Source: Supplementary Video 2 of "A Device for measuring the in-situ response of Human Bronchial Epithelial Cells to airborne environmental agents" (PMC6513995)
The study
The authors build a chamber with windows above and below the culture, so that cells can be filmed while airborne material is delivered to them. They test it on primary normal human bronchial epithelial cells, grown as a confluent, differentiated layer (ciliated, goblet, basal and clara cells) at an air-liquid interface, and measure cilia beating and cell motion.

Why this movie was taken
It is a sample from the cell-motion recordings, for a smoke-exposed culture (a separate movie shows a clean-air control). The protocol is two exposures of two cigarettes each, about 16 min per exposure, separated by 60 min of rest; where they fall on the printed clock is not stated. Single panel, label-free white-light oblique illumination, 20x objective, seen from above; no fluorescent marker. Images were acquired every 5 min for 12 h; the printed clock runs from 5 to 625 min over 63 frames, so about 10 min per frame. Scale bar 50 µm.

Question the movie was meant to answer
Do cells in the layer move, together or relative to one another, during and after smoke exposure, and how does any motion vary over time?

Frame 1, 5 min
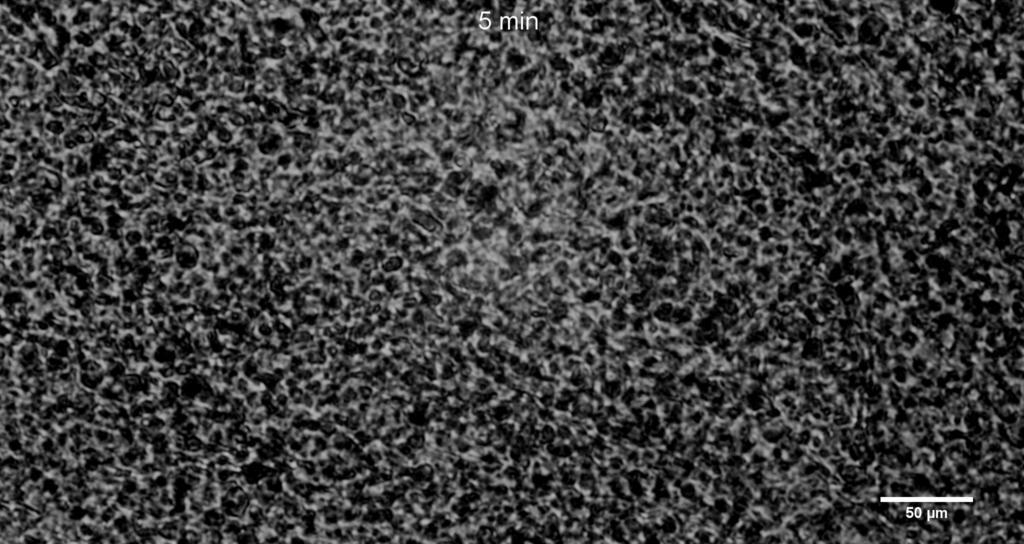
This is a reconstructed airway lining: human bronchial cells packed into a confluent, pseudostratified sheet with air above and medium below. Basal cells anchor the sheet and renew it, goblet and clara cells secrete, and ciliated cells sweep mucus along. Tight and adherens junctions seal neighbours together and link their actomyosin, so a pull by one cell is passed to the next. In mature, unstressed airway cultures this coupling usually holds cells nearly fixed, or jammed; injury or irritants can loosen them into collective flow. Smoke delivers oxidants and aldehydes to the apical surface, and the experiment asks whether that stress makes cells move, as a group or past one another.

At this first time point the sheet looks continuous: tightly packed, rounded profiles roughly 5–10 µm across fill the field, with no wound, bare patch or free edge that would prompt migration. Contrast comes from refraction at cell borders and apical surfaces, so cell types cannot be told apart. The paler, less distinct central region may be a thicker or mucus-covered area, or simply uneven focus or lighting. One frame cannot show whether cells are jammed or already moving, nor whether smoke has arrived, and ciliary beating is far too fast for this sampling.

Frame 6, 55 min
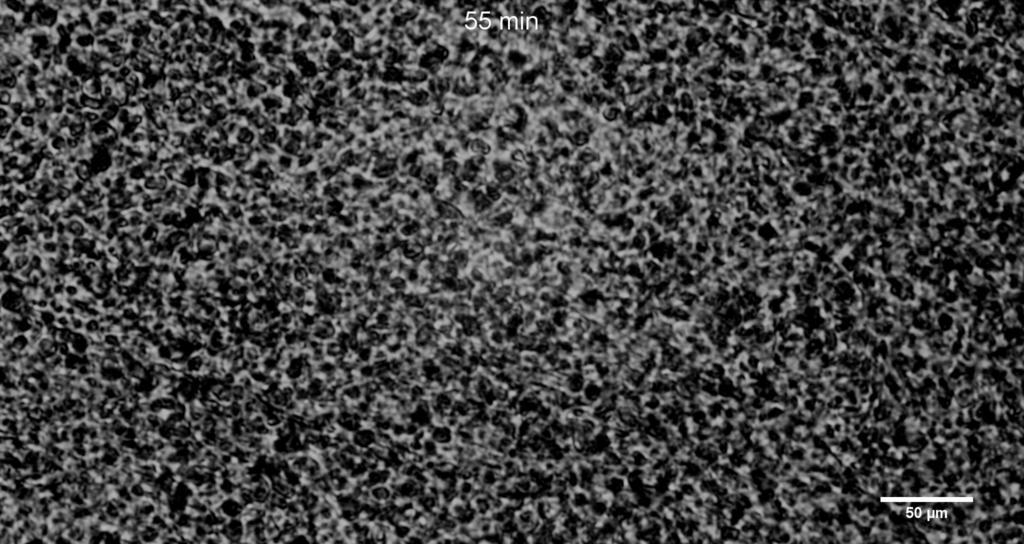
The sheet is not jammed: the whole visible layer creeps in one direction while staying confluent. Cells advance about 0.10 µm/min at first, 0.13 by 45 min and nearer 0.2 in the last step, roughly 6 µm in 50 min, and nearly all of them share one heading. The last step is the least certain, because the cells' appearance begins to change during it.

Motion this uniform could suggest a drifting stage. However, a second, fixed texture with scattered dark marks, probably the porous support or material on it, shifts only about 0.85 µm in the same time. The cells therefore move over their support, and drift explains only a small part of the displacement.

A shared heading over more than 500 µm fits junction-linked cells passing traction to one another, with basal cells probably pulling on the support below. No gap opens, so adhesion appears to hold. Smoke timing is unknown, so this motion cannot yet be attributed to it.

The pale central area stays put while cells move through it, so it is more likely lighting than thick tissue or mucus.

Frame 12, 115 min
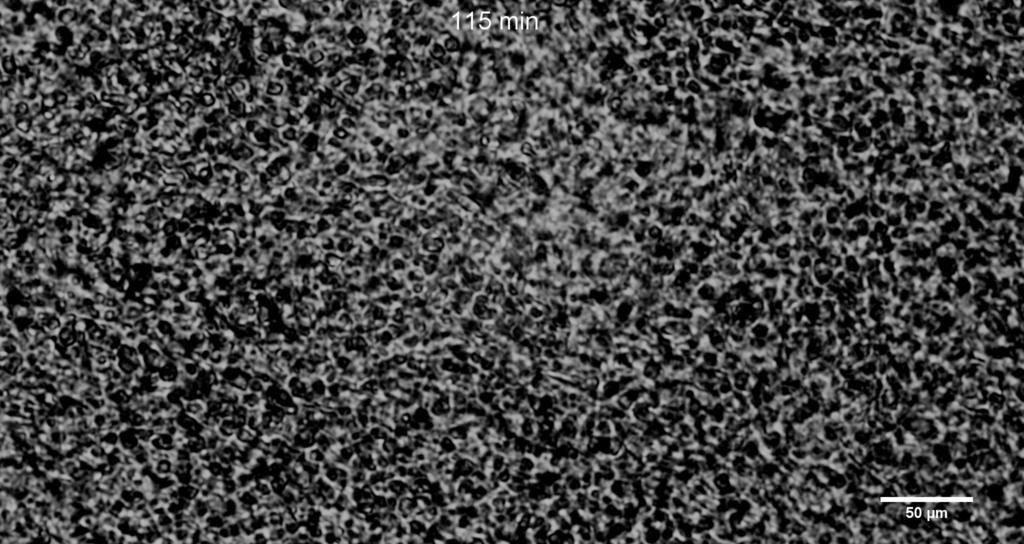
The sheet stalls and then restarts. Between 55 and 85 min the shared heading breaks down and speed falls to about 0.08 µm/min, below its starting pace. From 85 min the cells move together again, at about 0.13 µm/min and then 0.19 by 95–115 min, on the earlier heading and faster than in most of the first 50 min. The side of the layer that the flow comes from, the trailing side, recovers somewhat faster than the leading side.

The appearance of the cells also changes abruptly, between 45 and 65 min, with crisper, ring-like profiles afterward. The support texture jumps by less than 1 µm in the same step, so some mechanical or focus disturbance occurred, and the disordered motion between 55 and 65 min may be partly that. The slow pace at 75–85 min is better supported, since the pattern is then stable.

Something applied to the chamber could have disturbed both optics and cells, but the clock does not mark smoke delivery. The crisper outlines alone are not evidence of rounding or death. On restarting, basal traction and junctional tension probably re-establish a common direction; no gap appears.

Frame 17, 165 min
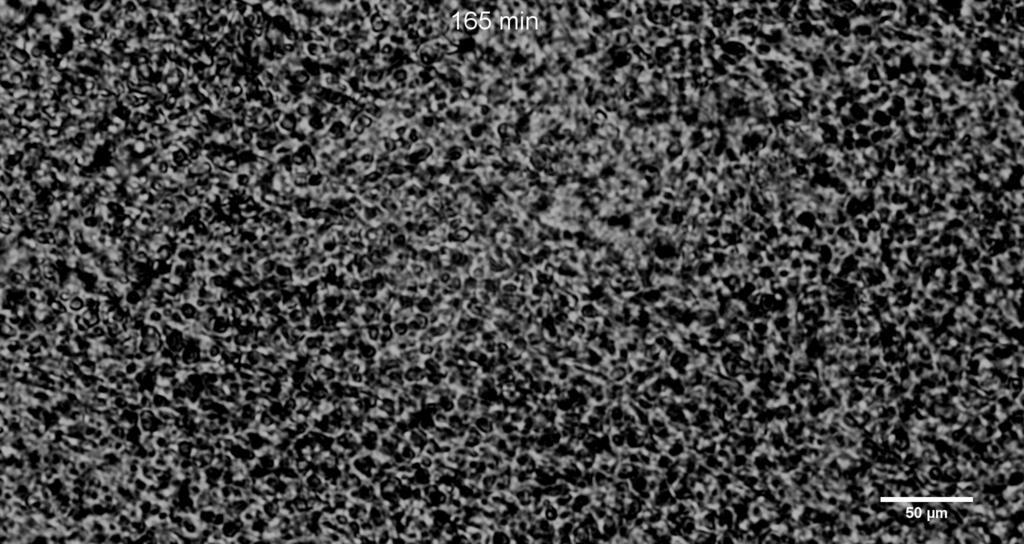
The sheet gathers speed as one body. Cells advance at about 0.24 µm/min at 115–125 min and about 0.3 by 145–165 min, more than double the first-hour pace, and nearly every part of the layer keeps the same heading. The trailing side moves fastest, about 0.3 µm/min, and the leading side about 0.2, with a smooth change between them.

Neighbours barely slip: regions 35 µm apart, several cell widths, usually differ by only about 0.03 µm/min. A small, sharply outlined ring near the centre, for example, covers about 9 µm between 125 and 165 min, close to the pace of the cells around it. Junctions are probably holding cells to their neighbours while traction is shared over hundreds of micrometres, so the tissue deforms gently instead of sliding at each border.

Dark profiles that hardly move belong to the fixed texture beneath, which moves less than 1 µm in this interval, so they should not be read as slow cells. No gap opens. The acceleration is gradual and tissue-wide, but with exposure times unknown it cannot be called a smoke response.

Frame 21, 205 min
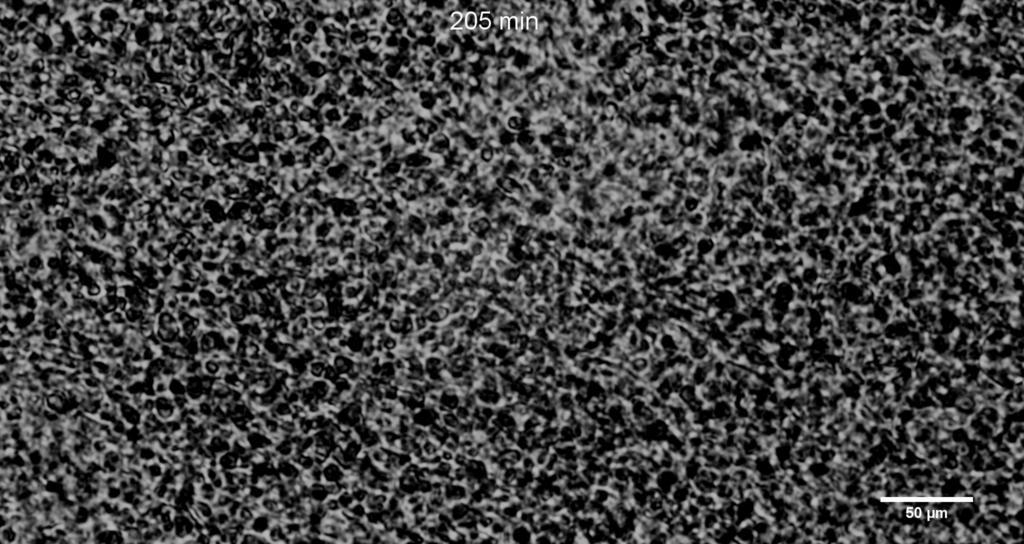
Collective migration now holds a steady pace across the whole visible sheet. Cells move at about 0.26–0.28 µm/min through all four 10-min steps, with almost no spread in heading. The oval pair near the centre, at roughly 0.3 µm/min, and the two smaller rings beside it travel with this general flow and keep their spacing.

The gradient seen in the last note persists: about 0.3 µm/min on the trailing side and 0.2 on the leading side. Faster cells behind slower ones should crowd the tissue slightly along the direction of travel, by a few per cent per 100 min, a strain that cells could absorb by narrowing or growing taller. Neighbour exchange is not needed to explain it.

Junctions probably spread traction far beyond single cells, which would let hundreds of cells advance in step. No gap opens and the acceleration has levelled off; nothing here marks a smoke response.

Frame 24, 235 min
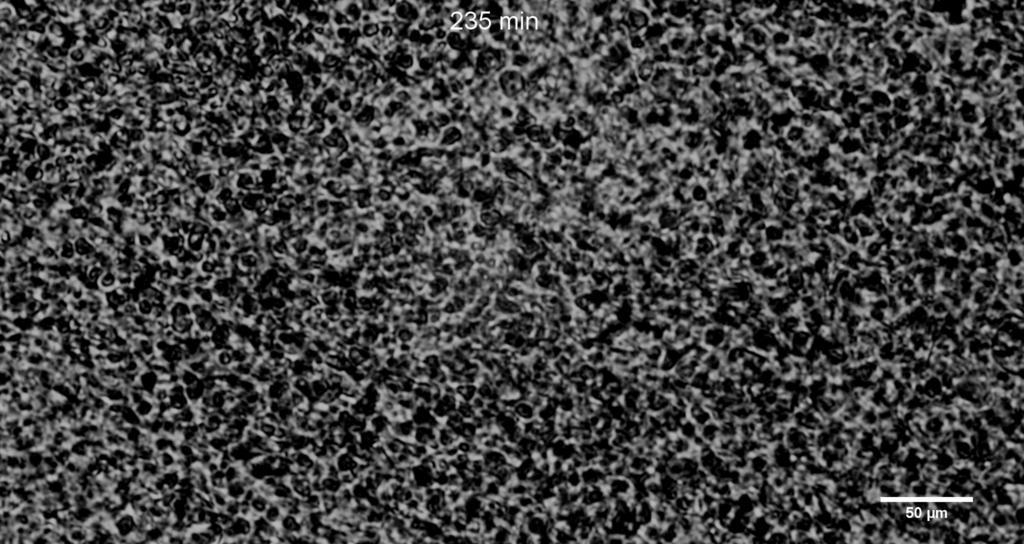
The whole sheet keeps migrating as a unit. Pace is nearly unchanged at about 0.26–0.31 µm/min, and three ring-like profiles tens of micrometres apart advance with it, 7–9 µm in 30 min, keeping their spacing. The trailing side still leads slightly (about 0.30 µm/min against 0.25 on the leading side), a smaller difference than before. The persistence of one heading supports junctions transmitting traction across many cell widths, probably with basal cells supplying the pull.

The oval pair followed earlier travels with its neighbours until 225 min, then loses its crisp outlines by 235 min while nearby rings stay sharp. The pair may have changed height or shape, or been overlain by apical material; a single frame cannot establish cell loss.

A dark profile toward the opposite side scarcely moves (about 1–2 µm). It is probably one of the marks in the fixed layer beneath, so it shows the cells gliding past the support and does not show a stationary region of tissue. The layer stays confluent, and its steady pace gives no sign of a distinct smoke-triggered change.

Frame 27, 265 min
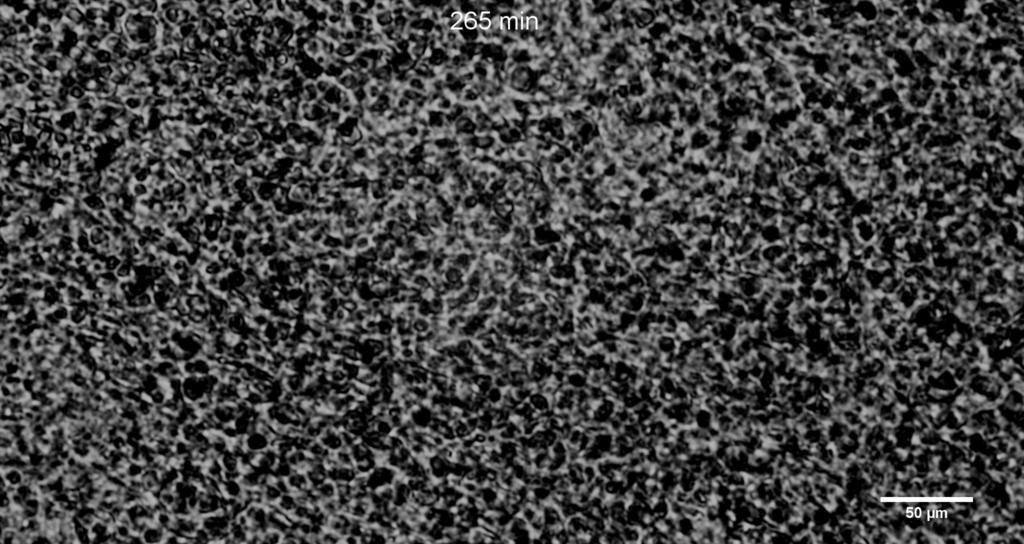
The sheet keeps migrating and begins to quicken, from about 0.25 to 0.32 µm/min over the three steps. An outlined oval that advances 10–11 µm and another, some 40 µm away, that moves 6–8 µm fall at either end of the range across the layer, although their tracks are less secure than the average.

The difference between regions is clear again and remains smooth: about 0.35 µm/min on the trailing side, 0.28 in the middle and 0.21 on the leading side. Junction-linked cells are therefore probably sharing traction while the tissue compresses gently along its path, with neighbours a few cell widths apart differing by only about 0.03 µm/min. The sheet remains confluent.

Many dark profiles change shape or fade between successive frames even as outlined ones persist. Changing cell height, surface liquid or slight focus drift could produce that, so it identifies neither extrusion nor death. Nothing marks a smoke response.

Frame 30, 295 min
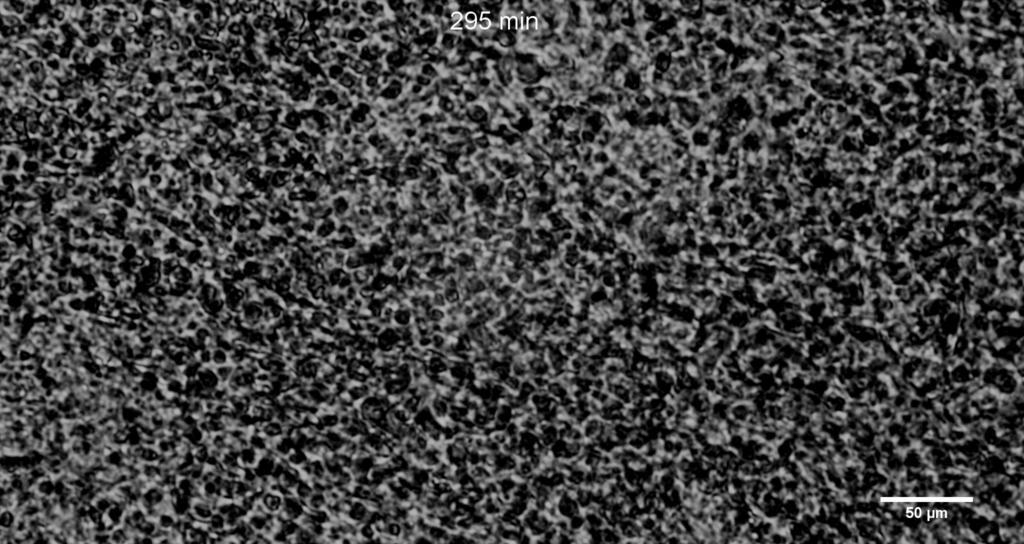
The sheet keeps flowing on its earlier heading, at about 0.32–0.34 µm/min and edging upward. The small oval ring and the oval tens of micrometres away, at roughly 0.35–0.4 µm/min, sit near the fast end of this range. The trailing side again moves fastest (about 0.35 µm/min) and the leading side slowest (about 0.24), and direction also begins to differ: cells on the leading side travel at a shallower angle than those behind. Junctions are probably still sharing traction while the layer bends its course gradually, with no sliding boundary.

A dark streak off to one side hardly moves. It behaves like the fixed layer beneath the cells, which has shifted only a few micrometres since the start, so it argues for cells moving over the support and not for an idle part of the epithelium.

Several larger rings sharpen only by 295 min, probably from changes in cell height or focus. The sheet stays confluent, with no distinct sign of a smoke response.

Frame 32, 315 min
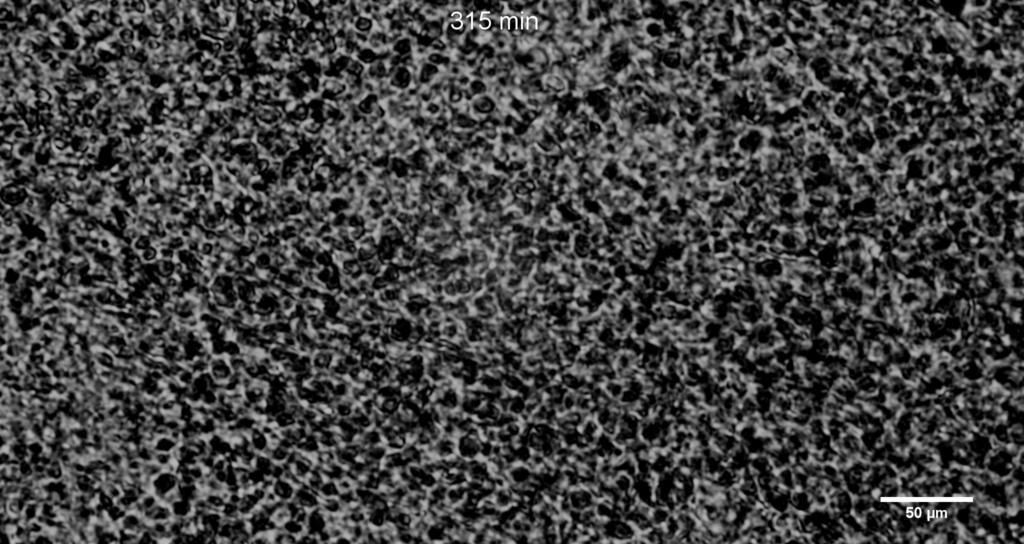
The sheet speeds up further as a whole, to about 0.36–0.37 µm/min in both 10-min steps. A dark rounded profile and an outlined oval some 90–100 µm away, moving at roughly 0.35–0.45 µm/min, are carried in this common flow. The gradient remains: about 0.40 µm/min on the trailing side, 0.36 in the middle and 0.29 on the leading side, all on closely similar headings.

Since the restart after 85 min, the pace has risen roughly threefold, with a plateau between about 150 and 250 min. This is measured over the same layer and not from different chosen cells, so the loosening appears real. Junctional and basal adhesions may be remodelling to allow stronger or better-aligned traction, but adjustment to the chamber could do the same, and smoke timing is unknown.

An irregular dark clump that barely moves is more safely assigned to the fixed layer than to lagging cells. Several large rings that sharpened at 295 min have already lost their outlines, so that sharpening was transient, more likely focus or surface liquid than a lasting shape change.

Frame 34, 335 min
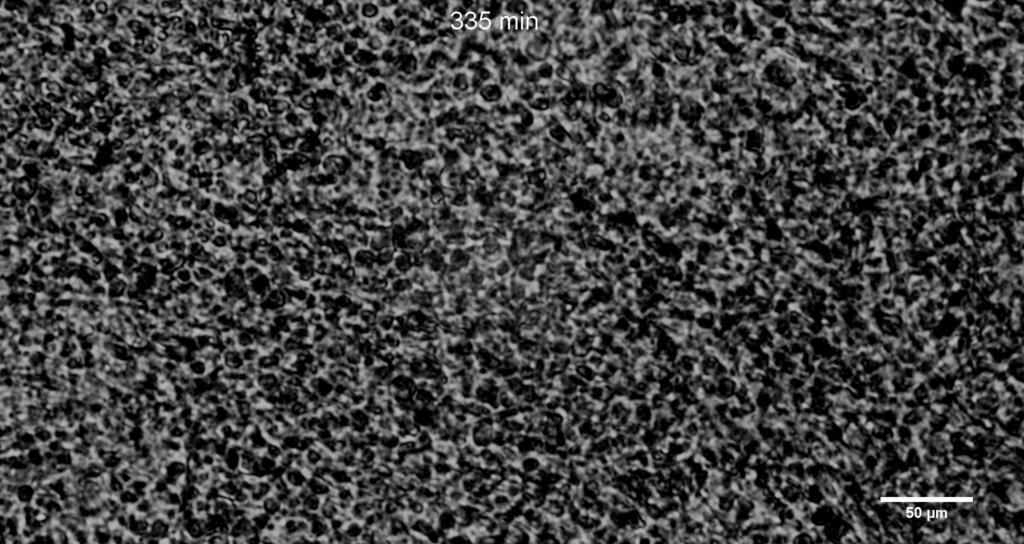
The sheet reaches its fastest tissue-wide pace so far, about 0.4 µm/min, and the difference between trailing and leading sides has almost gone: every third of the layer moves at about 0.37–0.43 µm/min. The leading side has caught up. The outlined ring, larger ring and compact dark profile followed in the lower central region, and the ring in the upper central area, all travel near this speed.

Headings fan out slightly, with leading cells on a shallower course, but direction is still shared across the field. Junctions are probably coordinating traction over at least 500 µm, well beyond a single fast patch. The dark clump that barely moves belongs with the fixed texture and does not mark a slow region.

A large, rough-edged round profile stands out in the upper part of the layer by 335 min, but focus or surface material could explain it. No gap opens. The tissue-wide peak follows a gradual rise over hours, so it gives no identifiable smoke response.

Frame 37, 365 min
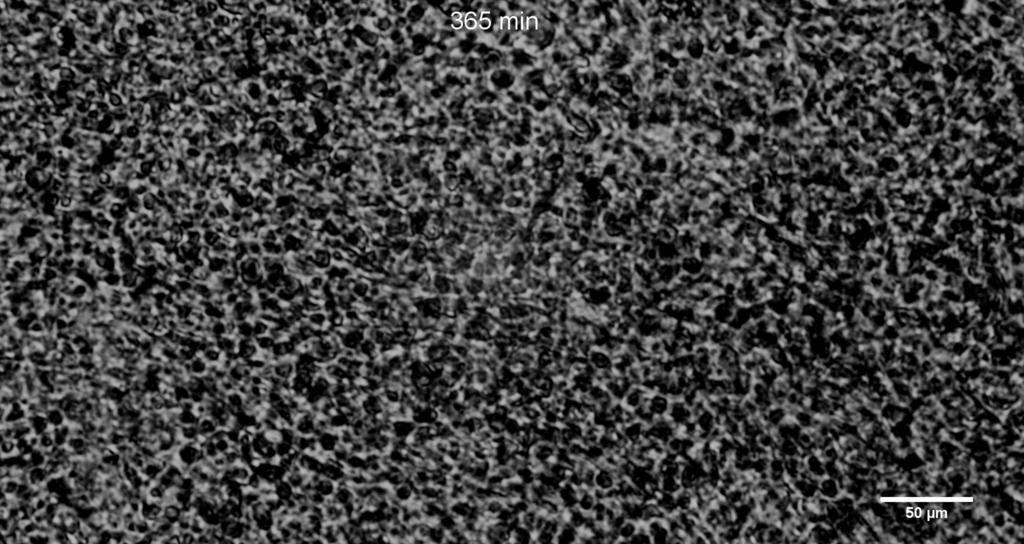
The whole sheet slows from its peak, from about 0.37 to 0.34 and then 0.30 µm/min, with its neighbour relationships largely intact. An outlined oval, a compact dark profile and a ring on the trailing side each advance about 11 µm in 30 min (roughly 0.36 µm/min) with almost unchanged spacing. The slowing reaches every region, so it is a change in the collective flow and not in a few cells.

Headings differ by perhaps 20° between trailing and leading sides, the leading cells taking the shallower course. Velocity varies gradually across the tissue, as expected if junctions share traction over many cell widths and yield a little at each border.

Elongated, parallel profiles become clear near the centre and persist from 355 to 365 min. They could be cells stretched along the flow, or strands of mucus on top.

The large rough-edged profile of 335 min is no longer recognisable, so it was probably transient. The layer stays confluent. The slowing has no marked cause and cannot be tied to smoke.

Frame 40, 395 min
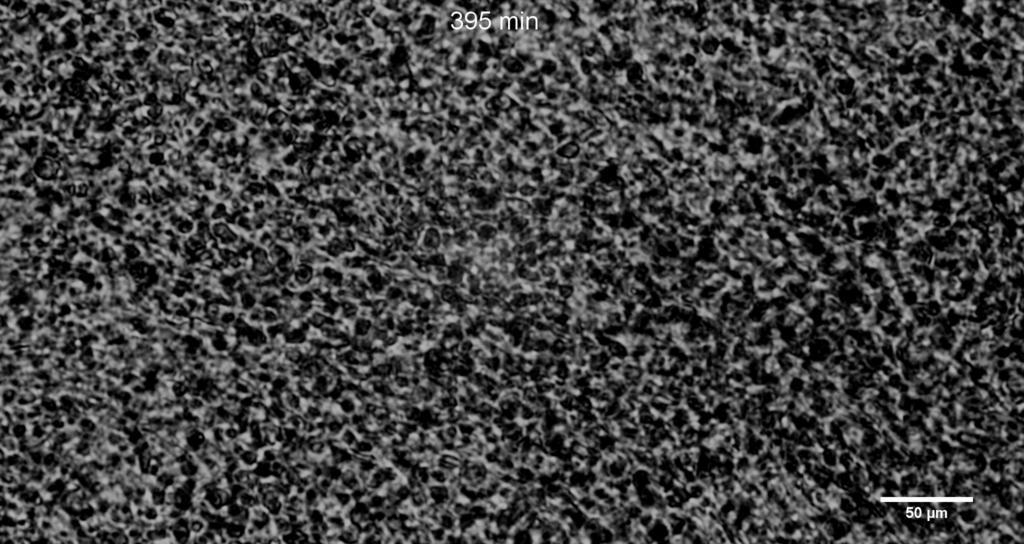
The sheet is still flowing as one confluent tissue, but its speed pattern is turning over. Overall pace is about 0.32–0.33 µm/min until 385 min and about 0.27 in the last step, a dip shared across much of the layer. The trailing side, fastest for hours, now averages about 0.29 µm/min against 0.33 in the middle and 0.28 on the leading side. An outlined oval and a dark clump just above the centre, with nearly constant spacing, and a ring and compact profile on the trailing side all move close to these values.

With the rear no longer outrunning the cells ahead, the gentle compression of earlier intervals gives way to slight stretching along the flow in the trailing and middle parts. Cells behind may be gripping the support harder or pulling less, while junctions keep them attached to those ahead.

The parallel elongated profiles seen at 365 min lose definition by 395 min, so they are weak evidence for lasting stretched cells; focus or surface mucus remains plausible. No gap opens, and nothing marks a smoke response.

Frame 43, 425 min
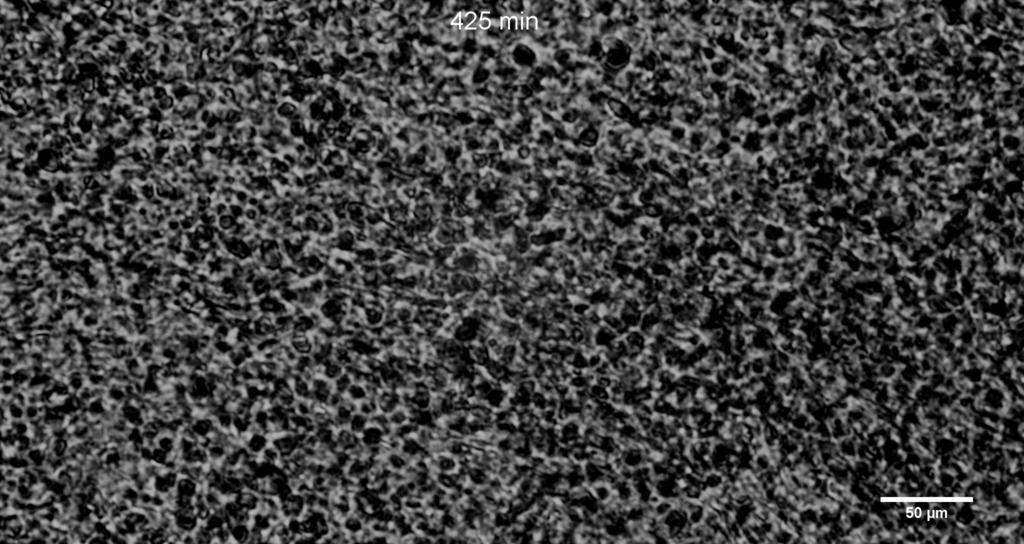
The trailing side of the sheet is falling behind while the rest speeds up. Cells there slow to about 0.22 µm/min, while the middle moves at 0.34 and the leading side at 0.36, so the earlier order of speeds has reversed. Trailing cells also veer more steeply across the flow than those ahead. A fast outlined oval (about 0.4 µm/min) and a slower compact profile some 50 µm away fit this widening range, although single tracks are less secure.

The layer must now stretch along the direction of travel between rear and front, by up to about 1% every 10 min. Junctions probably carry that tension, since no gap opens, and cells could respond by lengthening or by rearranging slowly.

The compact profile looks larger and darker from 415 min while moving with the tissue, and by 425 min a large ringed profile stands out nearby. They could be swollen secretory cells or cells beginning to round up, but surface material or focus could also explain them; no extrusion is visible. Nothing here dates or identifies a smoke response.

